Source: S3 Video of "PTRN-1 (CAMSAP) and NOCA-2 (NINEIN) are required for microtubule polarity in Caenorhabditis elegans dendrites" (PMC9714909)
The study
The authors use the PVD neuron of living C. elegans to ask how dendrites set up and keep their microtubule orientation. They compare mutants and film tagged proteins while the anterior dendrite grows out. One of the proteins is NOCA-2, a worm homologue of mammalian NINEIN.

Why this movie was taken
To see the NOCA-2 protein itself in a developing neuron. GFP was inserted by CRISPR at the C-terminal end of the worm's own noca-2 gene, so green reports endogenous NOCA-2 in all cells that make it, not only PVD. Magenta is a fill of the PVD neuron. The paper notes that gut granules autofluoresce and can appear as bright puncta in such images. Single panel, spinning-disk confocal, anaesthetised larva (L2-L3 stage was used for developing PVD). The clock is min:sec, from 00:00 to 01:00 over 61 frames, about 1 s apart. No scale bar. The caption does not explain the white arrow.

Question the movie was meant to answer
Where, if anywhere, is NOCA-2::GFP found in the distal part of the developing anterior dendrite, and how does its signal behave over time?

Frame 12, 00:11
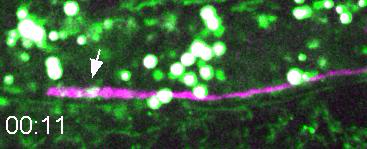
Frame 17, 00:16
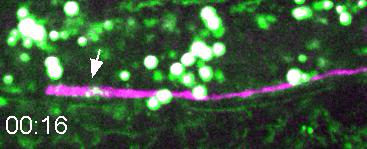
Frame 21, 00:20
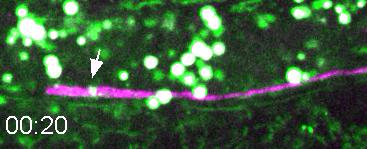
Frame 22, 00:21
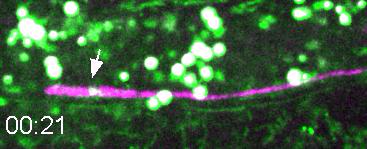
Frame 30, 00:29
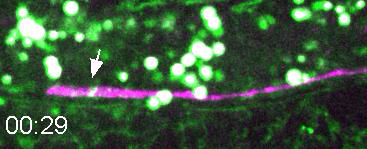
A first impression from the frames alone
NOCA-2 cluster repeatedly tightens and loosens around one fixed site. Seen in frames: the signal is one compact focus around 00:08, 00:13, 00:18-00:20, 00:24, 00:28, 00:37, 00:44 and 00:53. Between these it is split, oblique or strung along the dendrite, with the widest scatter at 00:23 and a shaftward trip at 00:34-00:36. It keeps returning to nearly the same place. Known: in growing PVD, gamma-tubulin tightens during pauses and scatters when moving tipward. Inference: several small carriers are repeatedly released and recaptured by a tether or opposing motors even when no net advance follows, so loosening alone may not mean a forward step. The seconds-long recurrence could reflect a motor tug-of-war with a preferred time scale, though the cycles look irregular.

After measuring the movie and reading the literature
NOCA-2 cluster briefly breaks up, then regroups
In one growing worm dendrite a group of NOCA-2 spots stayed at one place for a minute and clearly broke up and regrouped once within seconds, but the repeated cycle that was proposed is not supported, and break-up and regrouping was already known for a partner protein.

Against the claim first: repeated tightening and loosening is not established. NOCA-2 mutant or motor tests, and imaging in depth, cannot be done with this movie, so mechanism is untested.

NOCA-2 marks vesicles thought to nucleate microtubules near the growing PVD dendrite tip. The first reader saw its cluster repeatedly tighten and loosen around one site and inferred release and recapture, perhaps with a preferred time scale.

The site is real in this one animal. The brightest position is within 3 px of x = 91 in 88.5% of frames, while the filled tip moves about 7 px forward. Shape varies beyond pixel noise.

The cycle is not supported. Of ten frames listed as compact, three have a high core fraction, five are moderate or ordinary, and two are among the loosest. If carriers were released and recaptured throughout, flanks should gain as the core loses. They do not (r = -0.004), even after correcting for field brightness and sharpness (r = -0.016); a simulated 10% exchange gives about -0.57. Exchange frames are no commoner than chance (p = 0.42). The apparent 15 s period fails a red-noise null, while simulated cycles are found.

One event survives. At frame 32 the core is 3.1 SD low and the flank 1.9 SD high, with field sharpness and 27 other puncta unchanged; p = 0.009 and 0.018 for such an extreme anywhere in the movie. Frames 35-36, the reader's shaftward trip, are weaker: the peak shifts to x = 100-101 and returns at frame 37, but sharpness is low at frame 35. This may be one focus moving or two puncta changing brightness.

In S5, the only other NOCA-2 movie, the main body is steady (core CV 0.07) and a tipward punctum breaks up after about 60-80 s. S4 GIP-2 has only a weak trade (r = -0.14, p = 0.051). S2 wild-type RAB-11 does trade between core and flank (r = -0.36), but around an advancing cluster. None shows the proposed fixed-site cycle.

The source says NOCA-2 dynamics resemble GIP-2 and RAB-11, citing this movie, and shows only a still and line scan. The 2020 eLife paper already measured GIP-2 alternating between tight and dispersed clusters, dispersed by kinesin-1 and gathered by dynein, with tipward steps.

Best reading, partly inferred: jostling vesicles in a persistent cluster, one clear brief break-up, and optical flicker. What is left as new is one NOCA-2 break-up without a tipward step.

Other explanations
1. Puncta moving through a thin optical plane, or local focus change: 20% as main cause. FOR: looser frames carry more total signal (r = -0.62, partly a clipping bias); compactness correlates weakly with sharpness (r = 0.34, p = 0.008); flank correlates with sharpness (r = -0.27, p = 0.04). AGAINST: unclipped core does not follow sharpness (r = 0.06) or other puncta (r = -0.01), and frame 32 shows no field focus change. Depth within the dendrite cannot be tested here.
2. Release and recapture repeated throughout, by opposing motors or a tether: 12%. FOR: frames 31-32; the return after 35-36; dynein re-clustering of GIP-2. AGAINST: no exchange outside 31-36 (r = +0.06) and no excess of events. Mutants were not filmed for NOCA-2 in the movies opened.
3. Tug-of-war with a preferred time scale: under 3%. No period against red noise, although simulated cycles are found.
4. Autofluorescent or epidermal puncta crossing the dendrite: 3% as main cause. Possible for single flank puncta; Fig 4C marks one possible granule. Unlikely for the core.

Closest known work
PMC7375809 (eLife 2020; passages opened): nearest. In the same growing dendrite GIP-2 'alternates between a tight cluster and a broader cluster with more dispersed puncta', with 'periodical changes of the diameter'; kinesin-1 disperses, dynein re-clusters. Same: cell, structure, tight/broad alternation. Differs: GIP-2 not NOCA-2, and dispersal goes with tipward movement. Left as new: one NOCA-2 break-up and return without a tipward step.
PMC9714909 (source; passages opened): says NOCA-2 dynamics resemble GIP-2 and RAB-11; no break-up at a fixed site in the passages read.
PMC10662051 (not opened; abstract opening): purified dynein and kinesin-3 on vesicles give runs, pauses and reversals. Different system.

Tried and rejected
- 15 s period (p = 0.016 by shuffling): rejected, core lag-1 autocorrelation is 0.53 and the AR(1) null gives p = 0.15.
- Clipped compactness: makes dim frames look tight; replaced by unclipped sums.
- Focus correction to reveal a hidden exchange: none appeared (r = -0.016).
- Puncta-count series: no period (p = 0.35).
- S2 as a check: wild-type RAB-11 r = -0.36, noca-2 r = -0.20, ptrn-1 r = +0.22. The cluster advances, its display is saturated, and core and flank were measured from a fixed-percentile background, so these are not used as mechanism.
- S4: abrupt brightness change near 400 s; only 200 frames measured.
- A check failed on a syntax error.

